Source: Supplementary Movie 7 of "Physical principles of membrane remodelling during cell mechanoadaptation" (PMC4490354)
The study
The authors change the spread area (by stretching the substrate) or the volume (by changing medium osmolarity) of adherent cells, mainly mouse embryonic fibroblasts on fibronectin-coated silicone (PDMS), and film how the cell membrane responds.

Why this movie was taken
It compares a control cell (top) with an ATP-depleted cell (bottom; 10 mM deoxy-glucose plus 10 mM sodium azide) during two successive rounds of 3 min in 50% hypo-osmotic medium, each followed by a return to iso-osmotic medium. Both cells express pEYFP-mem, a membrane-targeted YFP, shown in grey. White-framed insets at the right enlarge the area in the white square of each cell. Labels give the medium ("iso-osmotic m." in the first and last frames) and the time, from 1 min to 16 min. Widefield fluorescence is likely but not stated for this movie. Brightness is not corrected for photobleaching. Scale bar 20 µm.

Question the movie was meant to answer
How does the cell membrane look during each change of osmolarity, and does depleting ATP make any difference?

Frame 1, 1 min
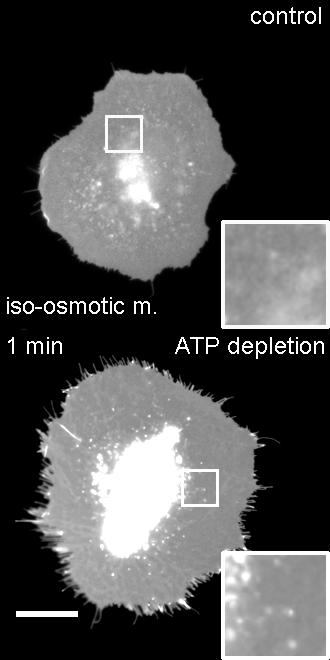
These two fibroblasts are spread and at rest in iso-osmotic medium, before any water has been driven in or out. Their plasma membrane is a nearly inextensible bilayer tied to the actin cortex beneath it and, on the ventral side, held to fibronectin by adhesions. Hypo-osmotic medium will draw water in and swell the cell, which probably uses up membrane stored in folds and small invaginations. Return to iso-osmotic medium draws water out and leaves surplus membrane that must fold, bend inward or be internalised. Deoxy-glucose and azide block glycolysis and respiration, so the comparison asks which of these steps are passive mechanics and which need ATP, for actin remodelling or membrane traffic.

In both cells pEYFP-mem covers the spread lamella almost evenly, and neither inset shows large membrane dilations. The puncta are probably endosomes or other vesicles, and the perinuclear signal is probably Golgi and recycling membrane, with cell thickness adding to it. The ATP-depleted cell bristles with short spikes, filopodia or retraction fibres, whereas the control edge is smoother with only a few. Its perinuclear pool is also far larger, though saturation hides its structure, and with one cell per condition different expression could explain that as well as the drugs.

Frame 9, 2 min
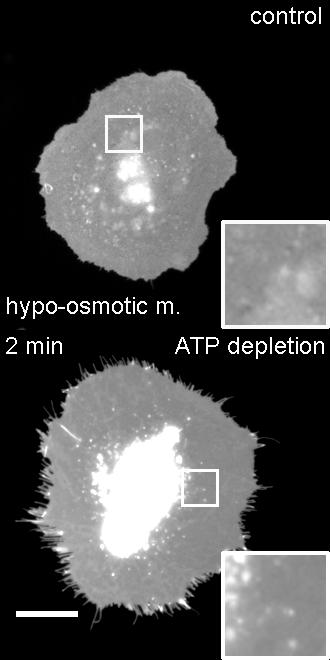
Hypo-osmotic medium should now be driving water into both cells, but only the control visibly responds. It replaces straight or concave stretches of edge with broad, rounded lobes, advancing by up to about 1.6 µm locally, and most of its fine fibres disappear as the edge moves past or absorbs them. The whole change appears in the first image after the switch, within one 15 s step, and the outline then holds. A faint arc behind one lobe suggests a ruffle or lamellipodium, so actin polymerisation is probably involved, but pressure-driven bulging could be as fast. The ATP-depleted cell only loses focus briefly: its outline, spikes, vesicles and fine lamellar texture remain those of the resting cell. Osmotic swelling takes about a second in kidney collecting-duct cells (PMC2809319), so the dilute medium may not yet have reached or acted on this cell. Its stillness therefore cannot be credited to ATP loss.

Neither inset shows large dilations. In the control, swelling probably goes mainly into height, which this view cannot measure, with folds and small invaginations supplying membrane. Its bright marginal fold has gone, leaving a small loop nearby, which fits partial unfolding but could also be ruffle turnover. Its internal puncta are rearranged and a few look ring-like, possibly swollen vesicles, though a focus change could contribute.

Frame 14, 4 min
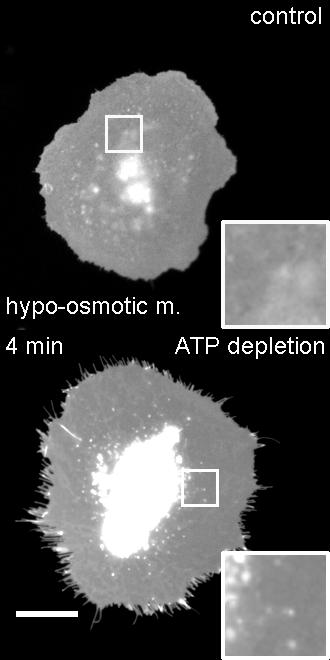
The control's swollen shape is already settled: across the few separate images between 2 and 3 min its lobes and small marginal loop hold position, so the edge advance was a brief burst that has paused. Its picture at 4 min is the 3 min image shown again, so the film gives no new evidence about the control here. Fibroblasts often begin regulatory volume decrease within minutes, losing ions and water, but this view from above could not show whether height is rising or falling.

The ATP-depleted cell keeps its outline, spikes, vesicles and lamellar texture just as they were before the switch, dimming only slightly, probably by bleaching. It still shows no visible sign of swelling, so it cannot yet be called a swollen cell in balance.

Neither inset gains dilations, as expected if no surplus membrane is being created. The control's persistent loop shows that not all its folded membrane was drawn flat. Its puncta blur and sharpen together with focus, which weakens my earlier suggestion that the ring-like ones were swollen vesicles.

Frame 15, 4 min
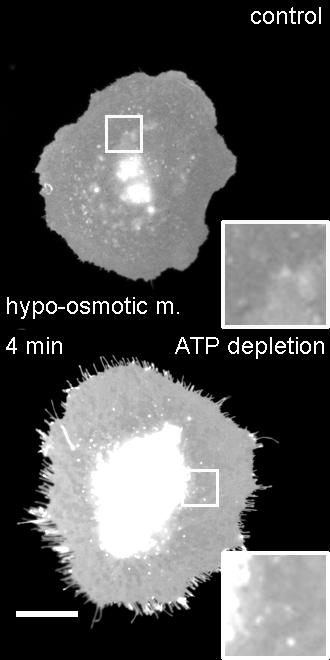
The ATP-depleted cell changes for the first time since the medium was labelled hypo-osmotic, about two minutes earlier. pEYFP-mem brightens by about a quarter across its whole lamella in a single step, the perinuclear glow spreads over nearby vesicles, and the fine texture of the lamella is rearranged. This may be the moment when dilute medium really acts on this cell, or when filming resumed after a pause. Because the outline is nearly fixed and the rise is general, it is unlikely to be membrane delivery; a change in exposure or focus, or EYFP's known sensitivity to chloride and pH, is more likely. The identifiable vesicles in the inset remain near their earlier positions, the spikes persist, and no large dilations, blebs or broad retraction appear.

The depleted cell's bright rod has swung to a steeper angle. It is probably a membrane process partly free above the dorsal surface, moved by fluid flow or thermal agitation, so its motion need not indicate remaining motor activity. A swing at the same step fits fluid being exchanged, but does not prove it.

The control picture here is its first hypo-osmotic image shown again, so whether its lobes and loop persisted to 4 min cannot be judged.

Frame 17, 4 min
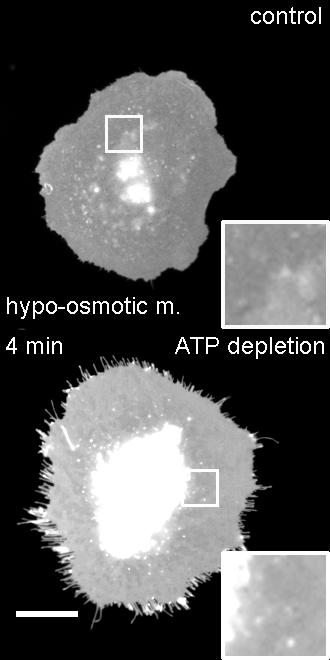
The ATP-depleted cell does not visibly change over this short interval, so membrane supply and cortical tension are probably close to balance at whatever volume it has reached. Its outline, spikes and rod hold their new state, the brighter lamella keeps its texture, and the inset puncta stay in place apart from slight changes in sharpness. There are no large dilations.

The control is represented by the same image as at the start of the interval. Its apparent stillness therefore says nothing about vesicle transport, and the two cells cannot be compared here: immobile vesicles in the depleted cell, over so short a time, are not evidence of ATP loss.

This is the baseline for the coming return to iso-osmotic medium. Water should then leave faster than membrane can be internalised, so any surplus bilayer would have to be stored locally, and structures that appear in both cells would point to a passive mechanical origin.

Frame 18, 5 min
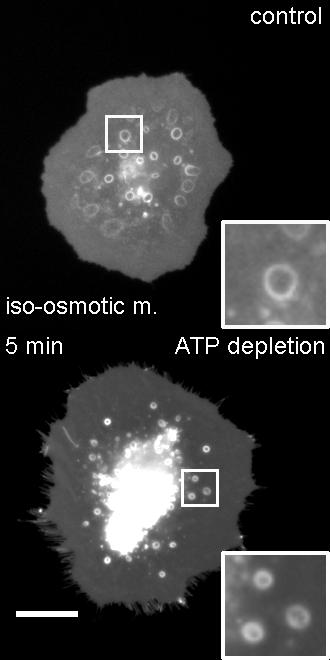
Returning water to the medium has left both cells with more membrane than their shrinking volume needs, and within about a minute both fold the surplus into hollow dilations. Each appears as a pEYFP-mem ring around a darker lumen, several micrometres across in the control and generally smaller and brighter in the ATP-depleted cell. Other experiments in this study place such vacuole-like dilations at the ventral membrane, where expelled water trapped against the substrate can push the bilayer inward. Their appearance in both cells argues that formation is largely passive and needs little ATP. In the depleted inset, the rings do not clearly match the earlier puncta, making simple swelling of existing vesicles less likely.

The control also loses its rounded lobes and marginal loop, leaving straighter edges, so its margin has partly withdrawn. The depleted margin stays almost fixed. The size difference may reflect cortical stiffness or adhesion, but one cell each cannot establish that. The general dimming could come from exposure, focus or EYFP chemistry, so it does not show membrane loss.

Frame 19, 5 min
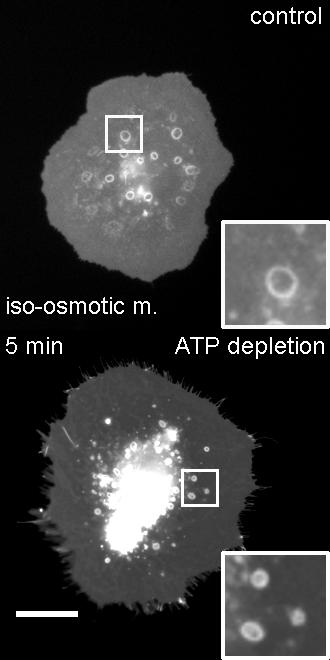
Both cells have begun taking back the membrane stored in their dilations, and they do so one dilation at a time. In the control, several of the large, faint pEYFP-mem rings farther from the cell centre shrink, become ragged or fade into the surrounding membrane, while the brighter central ones, including the one in the inset, keep their size. In the ATP-depleted cell, several isolated rings contract to small dots, and one of the three in the inset collapses to an irregular clump while its two neighbours stay hollow. Sharper focus probably thins these rings, but cannot explain collapse beside intact neighbours.

Trapped fluid probably drains along the cell-substrate cleft or back across the membrane, letting each pocket flatten or close. Local adhesion and cortical resistance may set different rates. Early loss in the depleted cell suggests that some collapse can proceed passively, though residual ATP is possible. Whether complete removal needs ATP remains open, because the dots may be remnants that persist.

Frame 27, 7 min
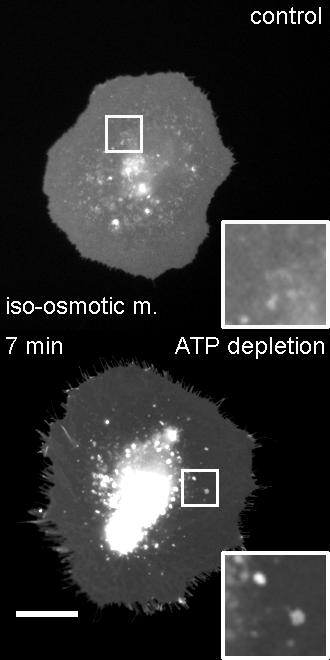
Both cells finish emptying their dilations, but they differ in what happens to the membrane left behind. The control's remaining pEYFP-mem rings shrink and lose their lumen, so fluid leaves first and the bilayer gathers into a bright spot. In its inset that spot then fades within about a minute to a faint patch beside small puncta. This membrane probably flows back into the surrounding plasma membrane or breaks into small vesicles; these frames cannot tell which. A few bright spots persist elsewhere, so clearance is incomplete.

The ATP-depleted cell loses its inset lumens sooner, perhaps because its dilations are smaller, which supports largely passive drainage. One collapsed ring dwindles to a faint dot, but the other two remain compact and bright at 7 min. Dispersing collapsed membrane may therefore be the more ATP-dependent step, possibly through actin, as this study proposes for dilation recovery. Smaller necks or overloaded signal in this one cell could also explain the persistence.

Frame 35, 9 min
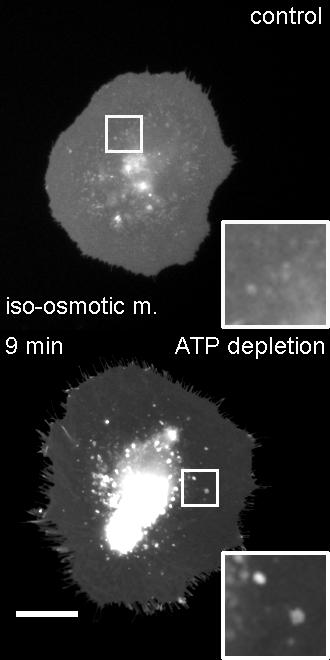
The control cell keeps clearing the membrane left by its collapsed dilations, while the ATP-depleted cell has stalled with its remnants in place. In the control, the bright spots around the cell centre dim gradually and many smaller pEYFP-mem puncta fade, although the lamella keeps nearly the same brightness, so bleaching alone is unlikely; slight defocus may contribute. The inset is left with a few faint puncta. In the ATP-depleted cell, the two compact remnants barely change in position, size or brightness over two minutes. This strengthens the idea that draining the lumen is passive but dispersing the collapsed membrane needs ATP, through actin or membrane traffic, which these frames cannot separate.

The control's margin is also active: a bright fold, probably a small ruffle, forms on one side around 8 min and is gone by 9 min, the nearby edge fills out, and fine spikes appear on the opposite side. The depleted outline and spikes stay fixed, consistent with arrested actin turnover.

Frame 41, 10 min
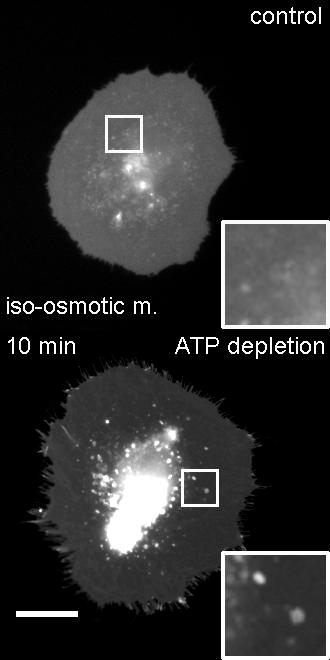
Both cells have reached a near-steady state in iso-osmotic medium, and neither forms new dilations, so volume and membrane supply are probably back in balance. The control's clearance has slowed to a tail: its one distinct inset punctum dims only slightly while staying in place, and several bright spots near the cell centre remain. These spots may be slow remnants, or ordinary endosomes and Golgi membrane that were never part of a dilation. Its margin still shows modest activity, drawing in slightly on one side and losing some fine spikes, as continuing actin turnover would allow.

The ATP-depleted cell keeps both compact pEYFP-mem remnants, as well as its outline and spikes. The remnants have now lasted about three minutes since 7 min, so they look stably arrested rather than merely slower to disperse. This is the starting point for the second swelling, which can test whether the stored membrane is still connected to the surface: if it is, tension might pull it flat without ATP.

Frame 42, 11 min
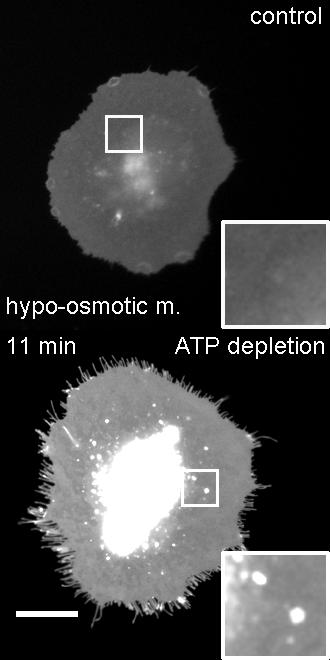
The second swelling leaves the ATP-depleted cell's stored membrane in place: both compact pEYFP-mem remnants in its inset persist at the same positions. Renewed tension has not pulled them flat, so they are probably sealed off from the surface or closed by narrow, stable necks. Their extra brightness is not growth, because the whole lamella and perinuclear pool brighten too. The lamella brightens nearly threefold, far more than the rise of about a quarter at 4 min, so one simple dilution of EYFP-quenching chloride does not explain both; pH, exposure or display settings may contribute. The fine texture of the lamella moves back toward the pattern seen with the brightening at 4 min, rather than the one at 2–3 min. That suggests the cell truly felt dilute medium only late in the first swelling. The gain also makes the spikes look longer around an otherwise nearly fixed outline.

The control's margin reacts at once, forming several small loops beside the edge, probably ruffles or folds remade by actin, with less broad lobing than in the first swelling. Its lamella dims slightly instead of brightening. Its inset punctum disappears, but the central puncta blur together, so defocus may hide membrane that has not truly been reabsorbed.

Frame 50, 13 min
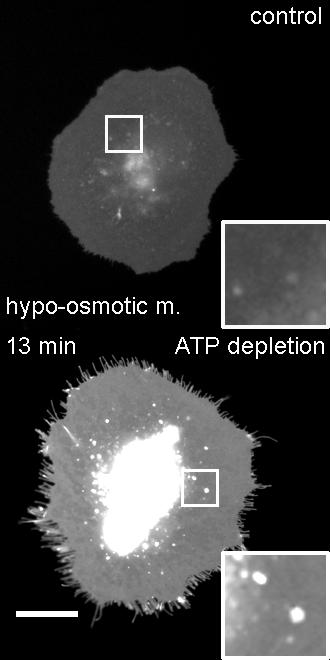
The control spends this second swelling remodelling its margin, while the ATP-depleted cell stays arrested. The control's marginal loops fade over about a minute. A bright pEYFP-mem fold, probably an actin-driven ruffle, rises beside one of them around 12 min and is nearly gone soon after. Most of the fine spikes on that side also go, and the edge there becomes smoother and fills out slightly. The folds may be flattening into the surface as membrane demand rises, but the brief new ruffle shows active turnover as well, so tension alone is not a sufficient explanation.

Puncta reappear in the control inset, fading and returning with focus. The disappearance at 11 min was therefore probably defocus, not reabsorption.

The ATP-depleted cell keeps its outline, spikes and both compact remnants after about two minutes of renewed swelling, which strengthens the case that they are sealed or narrowly necked. Its slight dimming is general, so it is not membrane loss. Neither cell forms large dilations, as in the first swelling.

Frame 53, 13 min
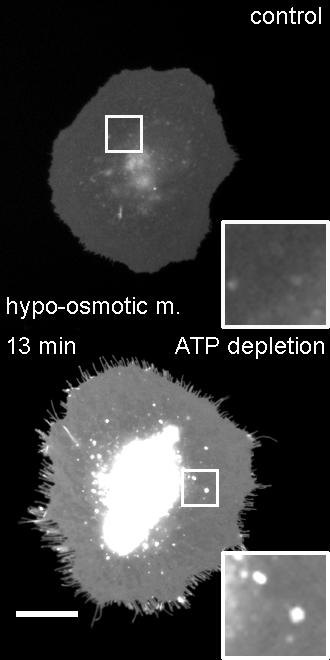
The control's internal membranes are still shifting about while the ATP-depleted cell's stay fixed, although both cells hold their shape. In the control inset, one pEYFP-mem punctum moves by about 0.9 µm toward the nearer margin, back toward where it lay a minute earlier, while a fainter neighbour shifts slightly the other way. Beside the perinuclear pool, a small cluster draws about a micrometre toward the cell centre. Because these displacements differ in direction, whole-cell drift cannot explain them. The inset punctum's back-and-forth path fits jiggling in an actively stirred cytoplasm better than directed transport; the cluster could be carried by motors, by cytoplasmic flow or simply be changing shape. A bright fold nearer the opposite edge also narrows to a thin streak, perhaps a dorsal ruffle tilting.

In the ATP-depleted cell, the two compact remnants, the surrounding vesicles, the rod and the spikes all stay in place, to within about 0.1–0.2 µm for the spots, which fits stalled transport and a cytoplasm no longer stirred by motors. Attachment to a stiff cortex or to the surface could also hold them. With no new large dilations in either cell, this is the baseline for the second return to iso-osmotic medium.

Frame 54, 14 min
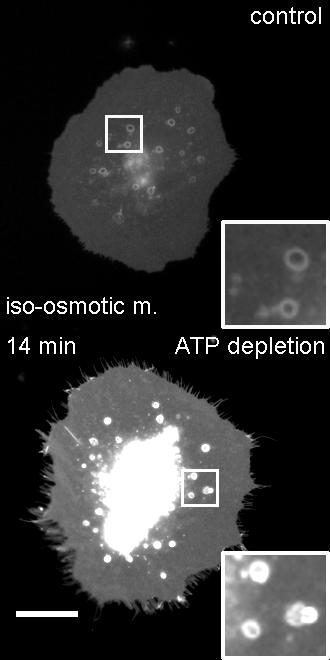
Leaving the second hypo-osmotic bath, both cells again fold surplus membrane into hollow dilations, so the response is repeatable and its formation still does not need normal ATP levels. Where they form differs. The ATP-depleted cell refills its old sites: about four fifths of its dilations lie within 1 µm of a first-round dilation, against about 3% expected by chance. The two inset remnants expand, one into a ring and the other with hollow lobes beside a bright core, and the third inset ring reopens where a first-round dilation had dwindled to almost nothing. The control forms about fifteen thin pEYFP-mem rings, roughly 2 µm across and smaller than most in the first round, nearly all of them 2.5 µm or more from any earlier ring.

This corrects my sealed-remnant reading: a sealed vesicle should lose water as the cytoplasm concentrates, so expansion favours persistent links to the ventral surface, letting expelled fluid refill stored membrane. The control has probably erased its old sites by reabsorbing membrane and remodelling cortex. In the depleted cell, leftover membrane, or an adhesion and cortex pattern that no longer changes, probably keeps the same weak spots.

Unlike the first return, the control margin barely withdraws. The depleted outline stays nearly fixed, and it dims by only about a sixth, against 60% on the first return.

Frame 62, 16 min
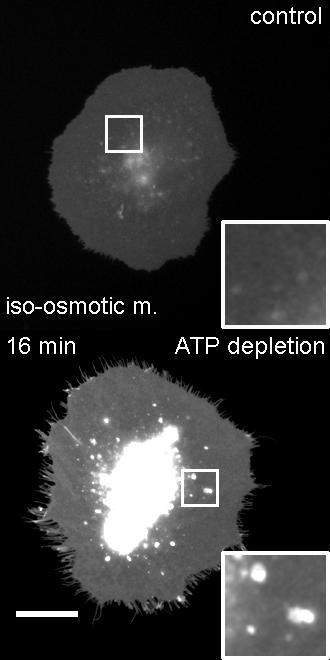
Both cells drain their second set of dilations, but only the control also clears most of the membrane left behind. Its pEYFP-mem rings lose their lumens almost at once, collapse to spots or short clumps, and then fade over roughly a minute, leaving the inset with only faint puncta. In the ATP-depleted cell the rings shrink more gradually, and one in the inset keeps a lumen until about 15 min. By 16 min the two older inset sites are again compact, bright remnants, while the newer ring has dwindled to a small dot, as has an isolated ring farther out.

This repeat strengthens the view that dispersal of collapsed membrane needs ATP, probably for actin remodelling or membrane traffic. Refilling and collapse at the same sites also support lasting links to the ventral surface. My suggestion that the depleted cell drains sooner because its dilations are smaller does not hold here; ATP may speed drainage too, though local adhesion or geometry could also set the rate.

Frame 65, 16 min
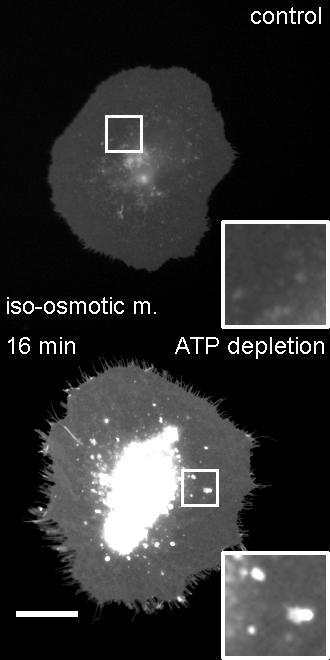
The ATP-depleted cell is still slowly compacting its collapsed dilations, while the control has nearly finished clearing its own. In the depleted inset, the upper pEYFP-mem remnant shrinks steadily from a rounded blob to a smaller, slanted oval, and an isolated spot farther out on the lamella also contracts. The other bright remnant and the small dot barely change, so a focus shift alone is unlikely. The upper remnant is probably losing its last trapped fluid, with saturation hiding any lumen, although slow passive flow of membrane back to the surface is also possible. "Arrested" was therefore too strong for every remnant; dispersal is better described as slow and incomplete without normal ATP.

The control inset keeps only faint puncta, and the clump below its perinuclear membrane thins slightly. Neither outline moves appreciably. Over both cycles, this pair of cells supports passive formation of dilations followed by ATP-assisted recovery, but it cannot separate actin remodelling from membrane traffic.

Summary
A spread fibroblast has a nearly inextensible plasma membrane tied to cortex and adhesions, so volume changes must be met by unfolding or storing bilayer. At rest (1 min), pEYFP-mem shows even lamellae without dilations. In the first swelling (2 min) the control edge rounded into lobes within one 15 s step and lost many spikes. From 3.5 to 4 min the control panel only repeats earlier images. The ATP-depleted cell looked unchanged until 4 min, when its lamella brightened and changed texture, so it may have felt dilute medium only late. On return to iso-osmotic medium (5 min), both cells folded surplus membrane into hollow rings, probably around expelled water trapped against the substrate. The lumens emptied by about 7 min. The control then dispersed most of the collapsed membrane by 9–10 min, but the depleted cell kept compact remnants. The second swelling (11–13 min) did not flatten them. The second return (14 min) produced dilations again, at the old sites in the depleted cell but mostly at new sites in the control. By 16 min the control was nearly clear, while the depleted cell still held bright, slowly compacting remnants.

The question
In the swelling images neither cell shows large dilations. Each return to iso-osmotic medium produces hollow, ring-like dilations in both (5 and 14 min), so formation does not need normal ATP. ATP depletion does alter recovery: the control inset fades to faint puncta, while the depleted inset retains bright remnants (9 and 16 min) and its sites are reused. The study's matching stretch movie agrees: the depleted cell there keeps its small reservoirs for over five minutes after release, while the control's mostly fade. The depleted margin barely moves on either return.

The movie answers membrane appearance clearly and the effect of ATP partly. It shows one cell per condition, the drugs may leave residual ATP, and saturation and focus obscure some structures. Repeated control images and the depleted cell's late response mean the first swelling cannot be compared between cells. The movie cannot separate actin remodelling from membrane traffic.

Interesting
1. About four fifths of the depleted cell's second-round dilations lie within 1 µm of a first-round one (about 3% expected by chance), but only one of fifteen in the control. Without ATP, unrecovered membrane still linked to the ventral surface, or a frozen cortex and adhesion pattern, may keep a memory of the sites. High confidence in the reuse in this cell, moderate in its cause; test with a membrane-impermeant dye or quencher plus TIRF, in many cells.

2. The depleted lamella brightened in hypo-osmotic medium by very different amounts (about a quarter, then nearly threefold) and dimmed on return by 60%, then 16%. The control also dimmed in single steps on return (27% and 12%), too abruptly for bleaching, as do untreated cells on elastomer in the study's other movies. EYFP's response to chloride or pH, focus, exposure and display settings are all possible; test with an insensitive membrane marker at fixed exposure, with ion sensors.

3. The control margin lobed broadly in the first swelling and its area fell 4% on return, but both responses were weaker in the second cycle (0.6% on return). The cell may have adapted its membrane reserve, cortex or adhesions, or simply drifted. Low confidence; test in many cells over repeated cycles with varied rest times, imaging actin and measuring membrane tension with tethers.

